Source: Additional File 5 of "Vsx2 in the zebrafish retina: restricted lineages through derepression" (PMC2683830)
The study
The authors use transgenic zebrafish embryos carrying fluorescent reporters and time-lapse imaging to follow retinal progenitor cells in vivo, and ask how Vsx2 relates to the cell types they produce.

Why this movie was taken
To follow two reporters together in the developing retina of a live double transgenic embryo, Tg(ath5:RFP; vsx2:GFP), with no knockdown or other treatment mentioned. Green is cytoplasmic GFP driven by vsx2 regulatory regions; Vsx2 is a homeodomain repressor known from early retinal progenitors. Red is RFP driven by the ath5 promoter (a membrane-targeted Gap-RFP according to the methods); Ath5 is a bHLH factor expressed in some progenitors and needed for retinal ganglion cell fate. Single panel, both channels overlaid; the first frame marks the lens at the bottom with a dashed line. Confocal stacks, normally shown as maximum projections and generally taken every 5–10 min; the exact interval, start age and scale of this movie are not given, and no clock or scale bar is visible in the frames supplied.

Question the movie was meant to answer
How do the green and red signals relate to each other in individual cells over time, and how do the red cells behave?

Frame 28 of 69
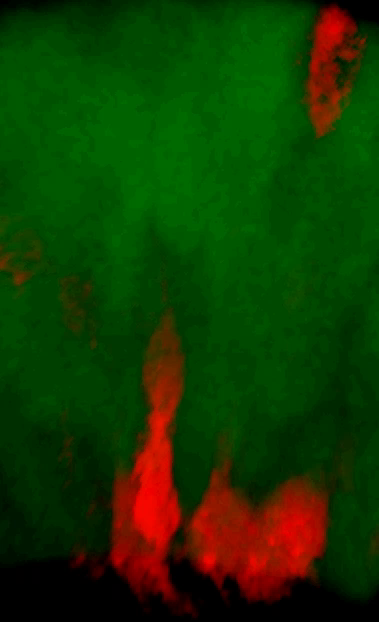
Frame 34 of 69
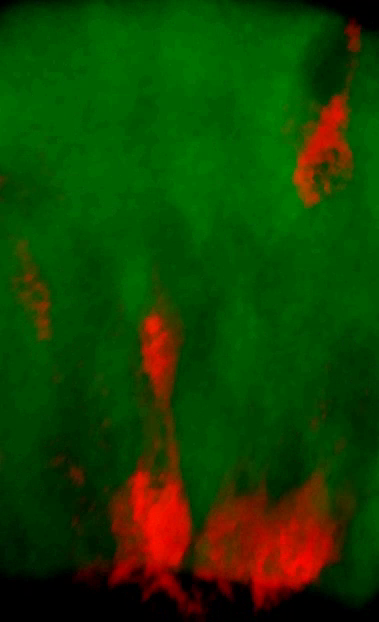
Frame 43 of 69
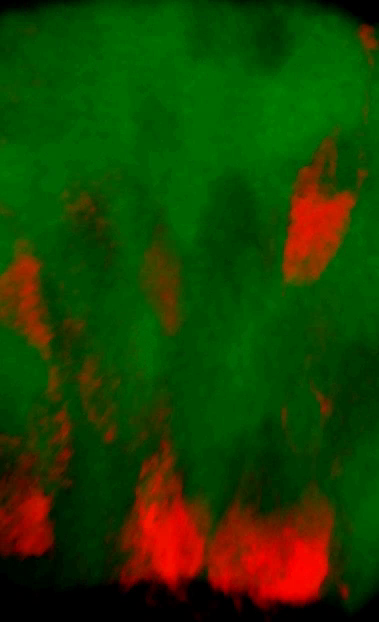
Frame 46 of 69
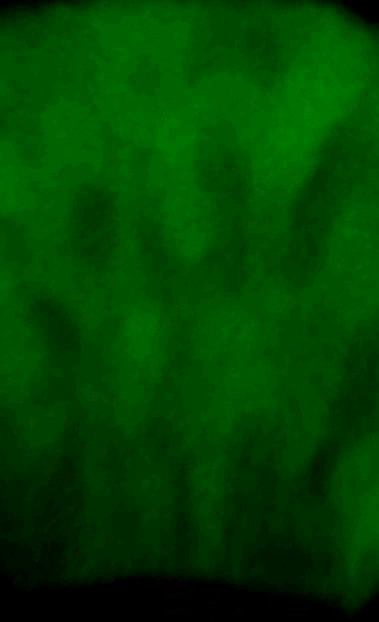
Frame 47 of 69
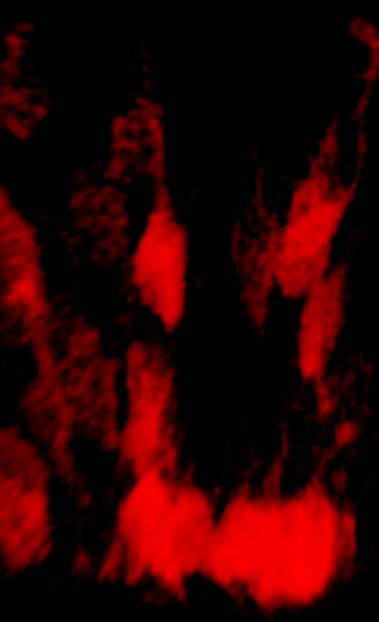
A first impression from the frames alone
Probable sisters descend, reverse, then part to opposite levels. Seen: after mitosis the ath5:RFP product moves basally (28-45), wavers (48-53) and shifts apically (57-61). It then resolves into two bodies (63-65); the upper stays apical and the lower moves close to the basal layer (69). Established: photoreceptor precursors can move basally and return, while ganglion cell precursors usually translocate basally. Inference: two sisters may travel as a stacked pair and reveal different fates only after a shared detour, so separation comes long after division. The separation is clear in the frames; kinship is not proven.

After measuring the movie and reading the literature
Two presumed sister cells backtrack before parting
In the one labelled division followed here, the two probable daughter cells sink together, back up towards the outer retinal surface by roughly 8-11 micrometres, and then part, one staying high and one dropping towards the ganglion cell layer.

What could not be tested comes first: there are no z-stacks and no fate markers, so kinship and fate stay inferred. Everything below on the reversal is one pair in one movie.

In the young fish retina, cells divide at the outer (apical) surface and their daughters then move to their layers. Here one red ath5 progenitor divides at the upper right, and the first reader saw its product sink, return and split.

The movement is there. The body's centre goes from y 66 at frame 28 to 247 at frame 50, then back to 152-155 by 59-62; its basal limit goes from 137 to 323 and back to 258. The raw return is about 12-14 um on my scale from Fig. 9F. The ganglion layer and a dim red cell just below do not follow. Green texture moves apically 7-32 px, leaving about 8-11 um, but weak green matches of up to 80 px keep local drift alive as a rival. The split is clear at 63-65.

Two cells are probably present long before the split: a bright band between two dimmer bodies from about frame 31, and two apical processes in 42-53. Around the split, pair-only red stays level while area grows and the saturated area vanishes. Against this, the total rises by about 60% between frames 45 and 59, and saturation then blurs overlap with real brightening. A cut between frames 27 and 28 hides cytokinesis. A second division at 61-63 remains possible, because the sister of a ganglion cell usually divides again.

So the late split concerns position; it does not show when fates diverge. The lower cell ends near, not in, the ganglion layer. The cause of the reversal is untested.

In Additional File 4, one marked pair of daughters stays stacked 6 h after mitosis, but the one nucleus labelled RGC descends with no reversal that I could see. The full sequence therefore repeats in 0 of 1 testable movie.

The source paper shows this cell in Fig. 9C-F and calls the lower daughter a ganglion cell. It puts one dot on the joined body and leaves the upper body unmarked; I found no mention of the return. The nearest paper opened, a review, gives ganglion cells outrunning their sisters and photoreceptor precursors going basally before apically. Left over is the joint retreat, once. Icha et al. 2016 was closed to me and may already show it.

Verdict: a real, single, modest event; a new case of known movements.

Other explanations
These overlap and do not sum with the main reading.
1. One labelled daughter with a second, subapical division at 61-63 (15%). For: dumbbell at 63; He et al. report the other daughter of an RGC-producing division divides again in 80% of cases; total red rises steadily beforehand. Against: no rounding seen; two-body look and two processes long before.
2. The lower body is an unrelated red cell from another depth or the right edge (10%). For: projection, other red cells nearby. Against: continuous neck at 63 and level total across the split.
3. The apical shift is mostly tissue thickening or local drift (15-20%). For: green texture moves apically 7-32 px, weak matches give up to 80 px, apical edge leaves the frame. Against: ganglion layer and the dim cell directly below do not move apically.
4. Two cells changing places on one track (8%). Against: the basal limit of the whole body retreats.

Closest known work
Nearest opened: PMC5767219 (review, passages): RGCs inheriting the basal process translocate basally faster than the sister (from Icha et al. 2016); photoreceptor precursors seen basally before apically (from Suzuki et al. 2013). Same: two daughters, basal then apical movement. Left as new: a joint return by both presumed daughters before one goes basally, n = 1.
PMC2683830 (source; passages and Figs 8, 9): same cell, endpoints and RGC claim; lacks the return and the sister.
PMC4529032 (passages): horizontal cells go basally, then apically; amacrine cells change direction. Differs: cell class, no sister pair parting.
PMC3485567 (passages): sister of an RGC divides again in 80%. Differs: lineage, not paths.
PMC7679139 (passages): Ath5 onset one cycle earlier; different step.
PMC3994774 (passages): early retinal neurons adjust position before layers sharpen; no sister pair.
PMC8356022 (abstract only): mouse photoreceptor nuclei repeatedly move apically and drift basally.
PMC5084647 (Icha et al. 2016): not in the open collection, unread; may already show such tracks. Poggi et al. 2005 not read.

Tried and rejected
Green-edge detection of tissue limits: unreliable as green fades; used a red-or-green gradient at the basal side. Single-window green registration: windows disagree (about -7 to -32 px; direct matching from 7 px basal-free values up to -80 px at r below 0.4), so given as a range. Region-wide red sum included neighbours; replaced by a pair-only sum, which is level only around the split. In frames 51 and 55 that sum also picks up the dim lower cell. Brightness alone to name the upper daughter: confounded by saturation. Hours: no interval, and the 27/28 gap is unknown. Linking File 4 nuclei automatically: too crowded; judged by eye and from the authors' marks.

